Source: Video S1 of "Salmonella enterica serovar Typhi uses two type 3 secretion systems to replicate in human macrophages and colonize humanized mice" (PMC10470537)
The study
The authors infect human macrophages with Salmonella enterica serovar Typhi (strain Ty2) and test what its two type 3 secretion systems, T3SS-1 and T3SS-2, do during infection, comparing wild type with mutants.

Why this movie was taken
It shows the wild-type strain in THP-1 cells, a human monocytic line turned into adherent macrophage-like cells with PMA. Opsonized bacteria were given for 1 h, then gentamicin was added to kill extracellular bacteria and kept at a lower dose. Single panel: grey is phase contrast (host cells); red is mCherry, made constitutively by the bacteria; green is GFP, from the same plasmid (pFCcGi), induced with arabinose only before infection, so that pre-made GFP is shared among daughter bacteria if they divide. Overlapping red and green can look yellow or orange. Incucyte live imaging, 20x. The printed clock is hours post-inoculation, 02:00 to 32:00, 31 frames, about 1 h apart. Scale bar 200 µm; field 0.34 x 0.31 mm.

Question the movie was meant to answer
What happens to the red and green bacterial signals over time in wild-type infected macrophages?

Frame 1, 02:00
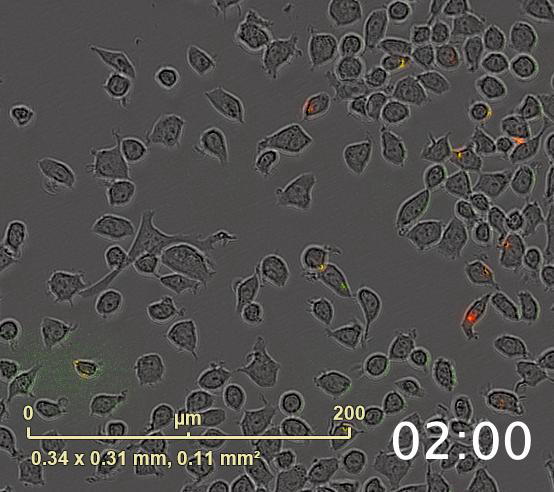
PMA-differentiated THP-1 macrophages are meeting wild-type *Salmonella* Typhi, which they normally engulf into phagosomes that acidify and fuse with lysosomes. Opsonins promote uptake through phagocytic receptors, so entry need not depend on T3SS-1-driven invasion. In other work, *Salmonella* remodels this compartment into a *Salmonella*-containing vacuole, where acid and nutrient limitation switch on T3SS-2 to deliver effectors across the vacuole membrane. What Typhi gains from each system in human macrophages is the study's question.

The reporter separates survival from growth. Bacteria keep making mCherry, whereas their preloaded GFP should roughly halve at each division; rising mCherry with fading GFP would indicate replication, and persistence of both would suggest little division.

At 2 h, infection is sparse and early. Only a minority of macrophages carry signal, mostly as small foci within the cell or at its margin, and phase contrast cannot prove that every marginal focus is internalized. Many foci retain both reporters, consistent with few divisions since induction. A few cells already look mCherry-dominant; uneven GFP loading or acid quenching of GFP could explain this as well as early division. Most hosts remain attached with intact outlines, some spread and others rounded, so no widespread killing is evident yet.

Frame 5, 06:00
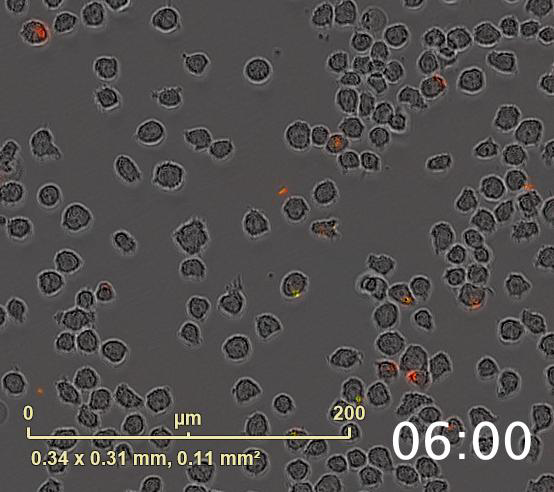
The macrophages have retracted, while the bacteria show at most the beginning of replication. Most rounding occurs between 2 and 3 h; two long, spread cells persist until 5 h, but by 6 h nearly all are compact, many with ruffled edges. Cells without visible bacteria round too, and macrophages given the mutant lacking both secretion systems round over the same hours, so neither bacterial load in each cell nor T3SS activity is needed. A shared cause is more likely, such as inflammatory signalling, soluble bacterial products or the wash and gentamicin step. Most still look intact, so rounding alone is not death, although a few pale, swollen cells at 5–6 h, one with an mCherry focus beside its condensed remnant, suggest isolated lysis.

Infected hosts remain a minority. GFP-positive area falls to about a third of its 2 h value while mCherry rises only slightly. More foci are therefore mCherry-dominant, though some macrophages keep GFP-positive bacteria. Uneven early division could contribute, but GFP fading this far ahead of mCherry gain points also to acid quenching or killing of some bacteria. Isolated foci outside cells are probably residual bacteria, which gentamicin should prevent from growing.

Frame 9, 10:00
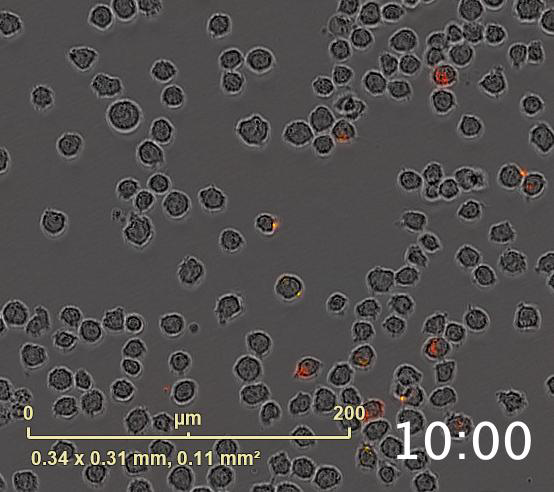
Typhi is now probably replicating in a small subset of macrophages, very unevenly. In several hosts, mCherry has spread from a marginal focus across much of the cell with little GFP, as expected if daughters dilute the preloaded GFP while making new mCherry. In the clearest of these the mCherry signal is about four times its 6 h value, compatible with roughly two bacterial doublings, although hourly matching is only probable and focus could alter brightness. The field as a whole gains little. Another infected host shows no rise, and others keep compact, GFP-retaining foci, including one large round host through 10 h, so some bacteria have divided little or not at all. Such mixtures of replicating and non-replicating Typhi are known from THP-1 macrophages carrying this reporter [PMC11150401], and probably reflect differences between vacuoles in acidity, nutrients and effector delivery. T3SS-2's contribution cannot be judged from wild type alone.

The hosts remain mostly rounded but alive: cells shift and regroup hourly, and one mCherry-rich macrophage appears drawn out at 7 h, then compact again by 9 h. Infected cells remain a minority, with no clear spread to new hosts or widespread lysis.

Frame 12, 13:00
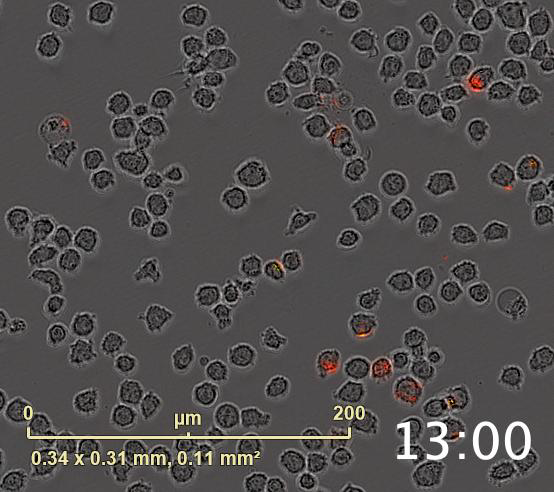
Typhi replication is now better supported, though still confined to a few macrophages. In the persistently mCherry-rich hosts, signal becomes brighter or fills more of the cell over 10–13 h with little GFP, as expected if dividing bacteria keep making mCherry while diluting their preloaded GFP. The most heavily loaded host nearly doubles its mCherry in these three hours and the field total rises by about half, while some infected hosts do not change. Even so, bacteria do not yet overrun these hosts, and some hourly changes reflect host movement and focus. Other hosts, including one that is probably the round macrophage noted earlier, keep compact GFP-positive foci, so a population that has divided little persists beside the growing one.

A few more macrophages appear to have lost membrane integrity. Pale, ballooned cells with condensed contents are seen at 12–13 h. One with weak mCherry closely resembles the swollen cell of 5–8 h at the same margin and is probably the same corpse; another has no visible bacteria. Swelling like this suggests lytic death, possibly pyroptosis, but phase contrast cannot identify the pathway. The brightest hosts remain intact, so heavy load is not yet visibly lethal, and uninfected neighbours show no clear new infection.

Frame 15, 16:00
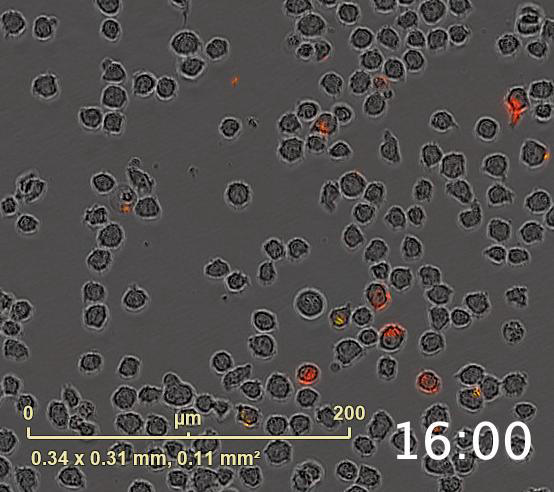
Typhi keeps and slowly expands its replicative niches: the four neighbouring mCherry-rich macrophages noted earlier all persist to 16 h, still bounded by intact membranes and still with little GFP. Their summed mCherry rises by about a third from 14 to 16 h. The flare at 15 h partly recedes by 16 h and also appears in a dead, ballooned cell, so much of it is focus rather than a burst of division. The mCherry-rich host in the other group brightens more convincingly, by about half since 13 h, and becomes drawn out, with signal extending past its main body by 16 h. Bacteria could lie in a thin process or be escaping a damaged cell.

A small macrophage nearby retains GFP-positive bacteria. Its GFP looks weak at 15 h but is clear again at 16 h, which dilution by division could not produce.

The ballooned macrophages have not recovered. One remains a pale shell around a condensed remnant, still holding bacteria, and the one without visible bacteria appears to collapse into granular debris, strengthening the case for lytic death. Most hosts remain intact and uninfected, with no clear spread.

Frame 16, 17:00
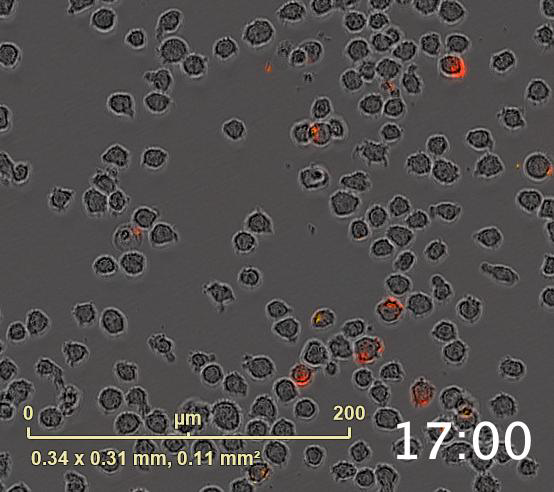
Typhi's replicative niches hold steady this hour, with no clear step in bacterial growth. The four neighbouring mCherry-rich macrophages survive with low GFP and intact outlines. Their signal shifts between sides of the cell, but total brightness changes little, so this is more likely movement of bacteria-filled vacuoles or cell rotation than division. The small macrophage nearby still carries a GFP-positive cluster, so those bacteria have divided little or not at all.

The drawn-out, heavily infected host has probably crawled about 45 µm and rounded up, its bacteria now concentrated on the side it came from. If it is the same cell, the earlier extension was probably a trailing process rather than bacteria escaping, and a heavy load has not stopped motility.

The ballooned macrophage remains pale, with mCherry now at its border with an attached neighbour. Engulfment by that neighbour is possible, but transfer is not shown.

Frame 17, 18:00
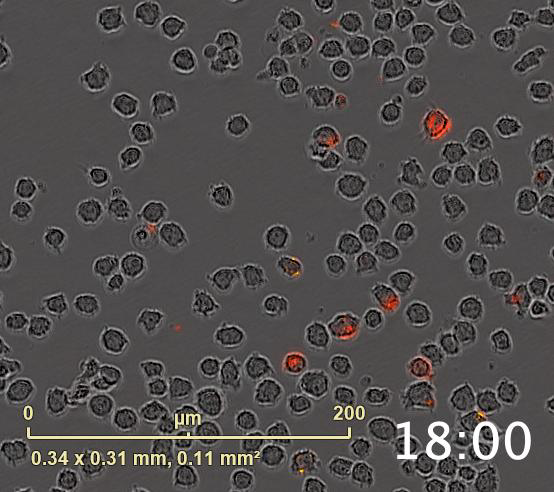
Typhi-bearing macrophages are moving substantially while their bacterial loads appear to rise. The drawn-out, heavily infected host has probably crawled a further 35–40 µm and now looks angular, with mCherry spread across more of its body and about half again as strong. Such motility argues that its cytoskeleton still works. Flattening could exaggerate a one-hour gain of this size, but the bacteria in a dead, ballooned cell do not brighten, so a general focus or display change does not explain it and replication probably contributes.

All four neighbouring mCherry-rich hosts remain intact, with summed mCherry up by roughly a third. In the upper one, bacteria shift to the opposite side of the cell, consistent with vacuole movement or host rotation; the lower-right host becomes smaller and rounder, which alone is not death. The small GFP-positive macrophage has probably moved away from this group, its bacteria now in two marginal foci. GFP persists, so separation of existing bacteria fits better than extensive division.

Next to the lower-right host, a large cell carries a compact focus, but a similar cell lay nearby at 17 h, so migration is likelier than new infection. The ballooned macrophage remains pale, with mCherry still at its neighbour's border and no clear engulfment.

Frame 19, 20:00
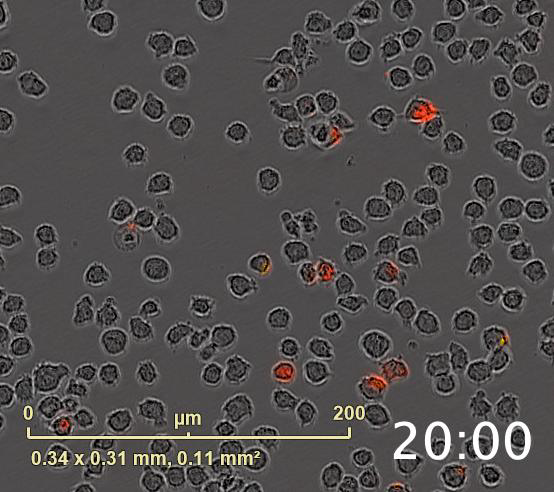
Infected macrophages are regrouping faster than Typhi is visibly multiplying. Where four neighbouring mCherry-rich hosts stood, there are now six mCherry-positive cells, two of the pairs touching. The large host that had probably crawled about 35 µm by 19 h is replaced at 20 h by two smaller adjoining cells, both with bacteria. Host division sharing out the bacteria is possible, though PMA usually stops THP-1 cycling; migration or transfer fits too, and hourly frames cannot decide. The extra bright host in the lower pair has no clear origin, so new infection is not shown.

The most heavily infected host stays intact and bright but moves only about 7 µm per hour, much slower than before. GFP persists in the small host as it moves, keeping the little-divided population in view.

The ballooned macrophage is now a paler shell around a dense remnant, with mCherry still at its border, so clearance is incomplete. Another pale, swollen cell without visible bacteria may be a further lytic death.

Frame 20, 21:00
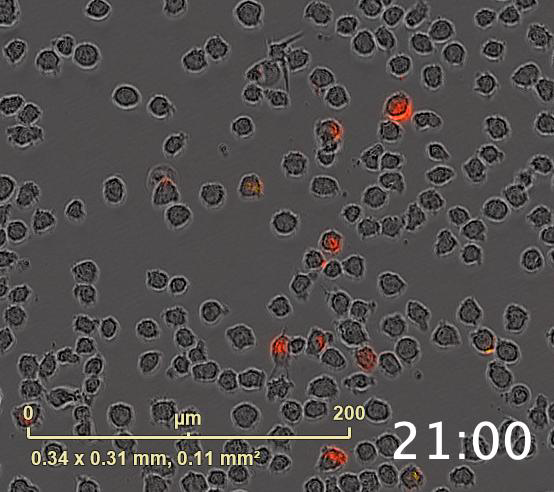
Hosts carrying Typhi are being rearranged, with at most a modest bacterial gain and no evident spread. The touching mCherry-positive pairs loosen into separate cells. Their crossing paths prevent firm matching, but the group still contains about six mCherry-positive sites, one now at a junction between two cells. The pairing at 20 h therefore need not mean host division or transfer. One low-lying host develops tapered processes, suggesting active adhesion or retraction. The heaviest host rounds up, its bacteria gathered along one side and its mCherry about a fifth stronger, a step small enough that host rounding could produce it.

The GFP-positive host has probably moved about 50 µm, still retaining both reporters, as has another at the far margin of this group. Little-divided bacteria therefore persist.

The ballooned macrophage and its attached neighbour appear to have shifted about 40 µm together. A living neighbour could be towing the corpse, or loosely attached cells could be drifting, so displacement alone is weaker evidence of motility than my earlier notes implied. The shell and border mCherry persist, so engulfment remains incomplete.

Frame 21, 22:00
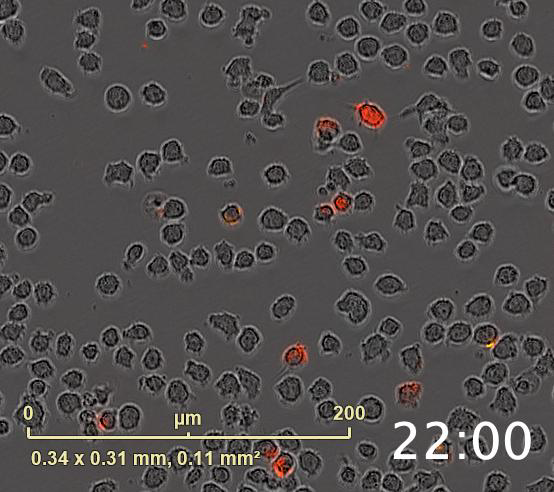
Typhi's heaviest load is now distributed throughout its host: mCherry that lined one side at 21 h fills the cell at 22 h, with little GFP. Bacterial growth may contribute, but an hour is short for such a change given the slow gains so far. Redistribution of vacuoles, focus, or compaction into a smaller oval is likelier. The host still has a continuous border and a pointed process, and has shifted about 17 µm, so it has not visibly lysed.

The other mCherry-rich hosts mostly rearrange. Two now lie in adjacent small cells, with bacteria more clearly inside both than at the earlier junction. The lower hosts cannot all be matched, but the number of positive sites is similar, so spread is not shown.

GFP persists around the margin of the small moving host and at the far junction, keeping little-divided bacteria in view. Nearby macrophages without visible bacteria flatten, one extending a long process, so spreading does not require a visible load. The ballooned corpse remains uncleared beside its neighbour.

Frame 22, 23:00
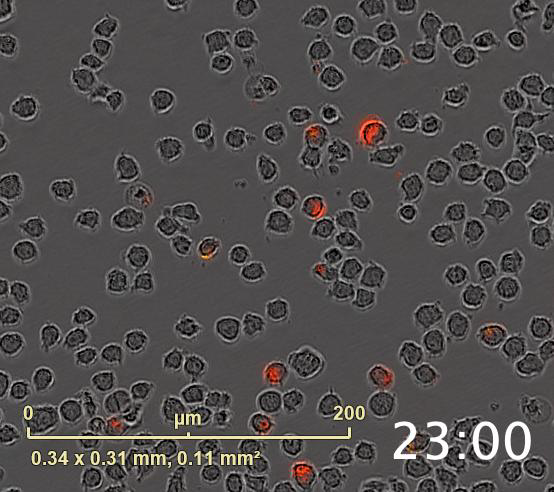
Typhi's heaviest load is redistributing inside its host rather than surging. mCherry that filled the cell at 22 h is now a crescent along one side, the host has rounded up, and GFP remains low. This reversal supports vacuole movement, cell rotation or shape change over an hour's growth. The border still looks continuous, although out-of-focus glow could hide small leaks.

The adjoining small hosts have probably separated by about 40 µm, each still carrying bacteria, so neither was merely picking up its neighbour's signal. The GFP-positive host has probably moved about 25 µm with its bacteria gathered at one margin, keeping the little-divided population in view.

In the ballooned corpse, mCherry now lies on the side away from the attached neighbour. The bacteria therefore probably stayed with the corpse, weakening my suggestion of engulfment. Two other pale, swollen cells, without a clear bacterial load, suggest further sporadic lysis. Nearby flattened macrophages are compact again, so their spreading was transient.

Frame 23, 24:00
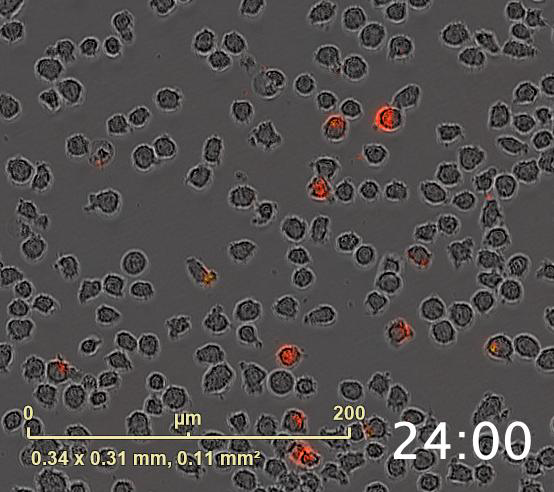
Typhi's established niches persist through this hour without a clear gain in bacterial load. The heaviest host shifts only about 13 µm and keeps its mCherry along the same side, with little GFP and a continuous border, so the load is still compatible with an intact macrophage. In another host to one side of it, mCherry that formed a crescent now fills a smaller, angular cell. Compaction or vacuole movement could explain this without bacterial growth.

The small GFP-positive host elongates, its bacteria gathered at one end. GFP also persists in the host at the far margin, so little-divided bacteria survive a day after inoculation.

A weakly mCherry-positive macrophage appears where none was evident, while one leaves a nearby cluster. A crawl of about 60 µm could link them, so new infection is not shown. The ballooned corpse has probably shifted about 35 µm, still holding bacteria but now beside a macrophage on a different side, which leaves towing, drift or a change of partner open. It remains uncleared.

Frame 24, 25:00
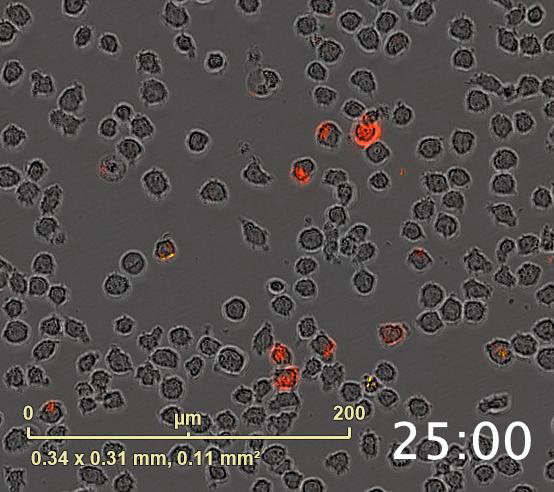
Typhi's heaviest load now looks larger as well as redistributed. In this host, which has probably moved about 13 µm, mCherry goes from one side to the whole cell and its total is about half again as strong as at 24 h, with little GFP. Spreading, glow or a change in focal height could supply part of that rise, but bacteria in a dead, ballooned cell do not brighten with it, so accumulated growth probably contributes. The angular host shows the reverse distribution, its filling signal retreating to one side with little change in total. That favours rotation, vacuole movement or shape change for the hourly rearrangement. Some mCherry reaches a granular body touching the heaviest host; glow, a process or leakage could explain it, so transfer is not shown.

A small, dense host now shows bright GFP puncta. Without arabinose this should not be new GFP, so it is probably a little-divided group that moved or came into focus, perhaps from a weakly labelled cell about 25 µm away. The known GFP-positive hosts also persist.

The lower, crowded group rearranges but keeps three bright hosts, so spread is not evident. The ballooned corpse remains, now against another macrophage and still uncleared.

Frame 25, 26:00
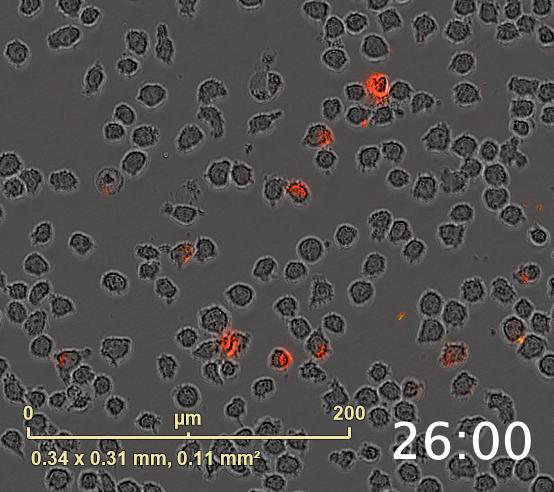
Typhi's most heavily loaded macrophage may be starting to lose integrity. After probably moving about 27 µm, it shows a condensed, dark-outlined interior within intense mCherry, hazy signal trailing from one side, and a separate mCherry focus between two neighbours about 20 µm away. Leakage or shedding of bacteria-filled fragments could produce this, as could a retraction process, the granular body seen last hour or out-of-focus glow. Uptake by neighbours is not shown.

The former angular host holds its load now on the opposite side, again favouring redistribution over growth. In the lower group three bright hosts remain but more dispersed; one probably moved about 40 µm, spreading its signal over a wider area.

The dense host's bright GFP puncta are no longer evident there. A GFP-positive focus now lies free about 45 µm away, so bacteria may have been released, though drifting debris is possible. GFP persists in at least two other hosts. Ballooned corpses remain uncleared, one still mCherry-positive.

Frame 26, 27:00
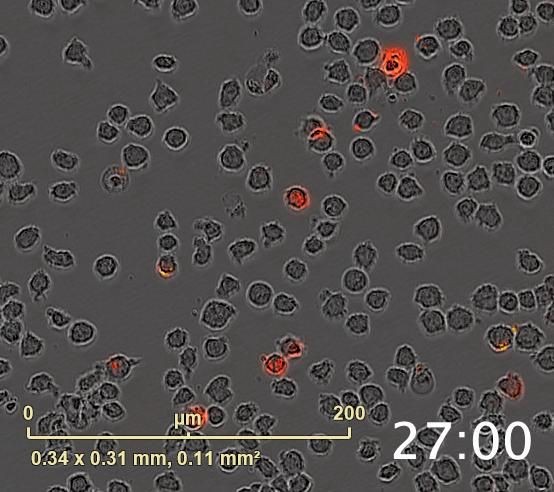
Typhi's heaviest host now looks more clearly to be dying. After shifting about 18 µm, it holds several dense clumps inside intense mCherry with a wide hazy edge, suggesting condensed contents and possible leakage, although focus glow adds to the haze. A small dark body and faint mCherry beside a thin, pale neighbour could be shed fragments. The mCherry focus that lay between two neighbours is now probably associated with one macrophage, at two opposite edges, and another nearby cell gains a marginal focus. Uptake of released bacteria is plausible, but surface attachment or the arrival of already infected cells fits too.

Lysis may also not require a heavy load: a weakly mCherry-positive macrophage in the lower cluster has probably ballooned into a pale oval.

Other mCherry-rich hosts persist without clear growth, some probably travelling up to 50 µm. GFP remains in the small host and at the far margin, while the free GFP focus is gone, through drift, uptake or focus loss.

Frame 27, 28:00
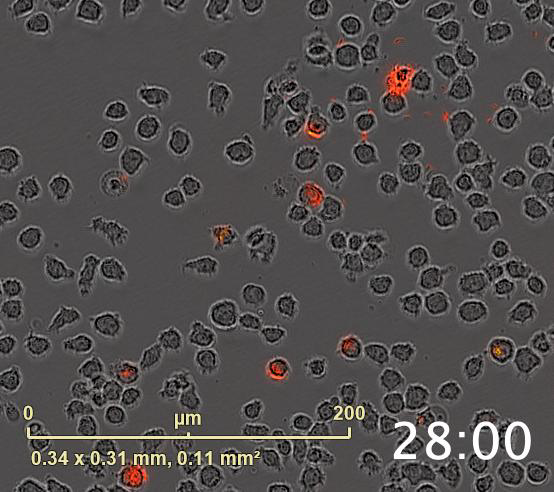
Typhi's heaviest host has now very probably ruptured and is releasing bacteria. After a shift of roughly 10 µm, its smooth outline has given way to a ragged, speckled mass of mCherry around dark clumps, and many small mCherry foci have appeared outside it, some up to about 90 µm away. Such widely separated foci cannot be focus glow, so leakage is now much better supported than at 26–27 h. A few free foci already lay well away from this host at 26–27 h, some near the edge of the field, so another source may supply some of the distant ones. Drift or swimming could have dispersed the bacteria, but constitutive mCherry does not show that they are alive, and gentamicin should kill those exposed to it.

Several foci sit against the edges of neighbouring macrophages, one of them between two cells. This could be the first step of re-uptake, but the bacteria look attached rather than clearly internalized, so new infection is not yet shown.

Elsewhere, other mCherry-rich hosts remain intact, so lysis is not synchronous. The small GFP-positive host has probably moved about 40 µm, and GFP also persists at the far margin, preserving the little-divided population.

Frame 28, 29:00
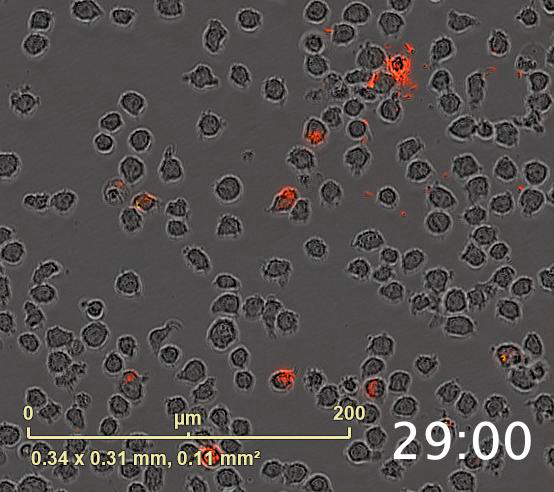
Typhi continues to spill from the ruptured host, which supports the lysis call at 28 h. After a shift of about 10 µm, its mCherry core is smaller around the dark clumps, while fragmented signal spreads farther along one side. Scattered foci occupy new positions, some streak-like and away from any cell, so released bacteria are drifting or swimming; their viability remains unknown.

Macrophages now crowd around the remains, perhaps drawn by bacterial products or dying-cell signals, although chance regrouping is possible. One has a bright mCherry patch on the side facing away from the corpse. Uptake is plausible, but bacteria squeezed between cells or an already infected arrival would look similar.

Near another cluster, a large pale shell around a dense remnant suggests a further lytic death, with mCherry only at its edge. Other mCherry-rich hosts persist without clear growth. The small GFP-positive host has probably moved about 50 µm, close to the ballooned corpse, and the far-margin host keeps GFP, so little-divided bacteria outlast the rupture.

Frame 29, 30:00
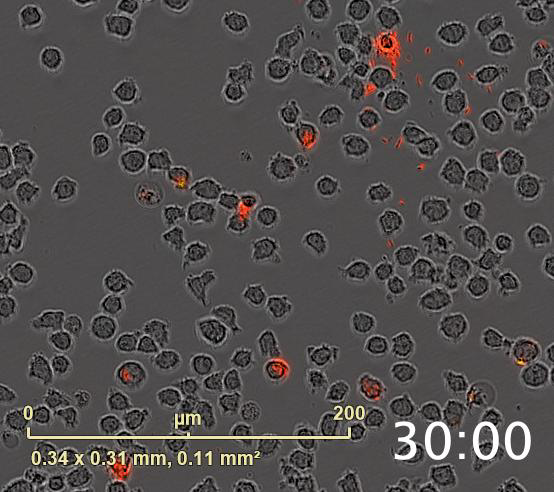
Typhi released from the ruptured host is dispersing farther, with new infection still unproven. After shifting about 15 µm, the corpse keeps a compact mCherry core around dark clumps, while separate elongated foci now lie in open space up to about 125 µm away. Drift or swimming could carry them, and mCherry does not show survival in gentamicin. The bright patch near the crowded macrophages is now a wedge in the gap between cells, favouring trapped bacteria over the uptake I considered at 29 h. Another macrophage carries foci only at its edges, so attachment remains as likely as entry.

A large pale shell around a dense, weakly mCherry-positive remnant in the lower group is probably the lightly loaded cell that ballooned at 27 h, still uncleared, rather than a further death. Other mCherry-rich hosts persist without clear growth this hour; one now lies tightly between neighbours, having probably moved about 25 µm. GFP remains in the small moving host and at the far margin, so little-divided bacteria persist. The old ballooned corpse, now apparently free of attached neighbours, remains uncleared.

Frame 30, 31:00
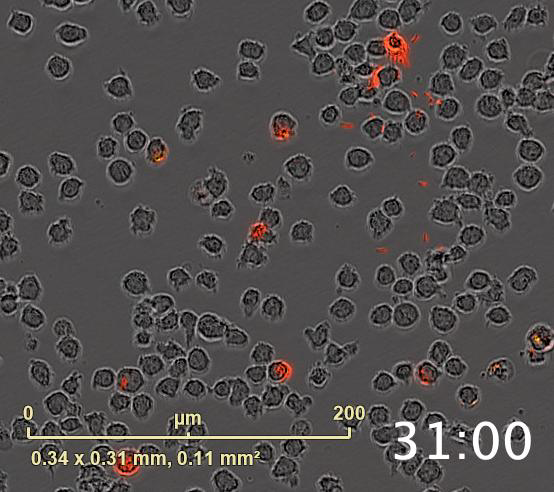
Typhi released from the ruptured host is lodging against and between macrophages, and one cell now gives the best hint of uptake. This macrophage, about 50 µm from the corpse, carries small mCherry foci within its outline rather than only at its edge, though bacteria lying on top would look the same. Elsewhere contact still looks external: the wedge has become a strip curving along one macrophage's border, and a thin line of mCherry lies at the junction of another pair. Free, elongated foci have moved but still reach only about 125 µm, so dispersal has not clearly widened.

The corpse keeps its mCherry core, trailing to one side. The host wedged between neighbours now shows a ragged, speckled mCherry mass, possibly an early loss of integrity. The lower group's pale shell is gone; a granular, mCherry-speckled body about 20 µm away may be its collapsed remnant.

GFP persists in the small host, which has probably moved 20 µm, and in the far-margin host. The old ballooned corpse probably now rests against another macrophage, still uncleared.

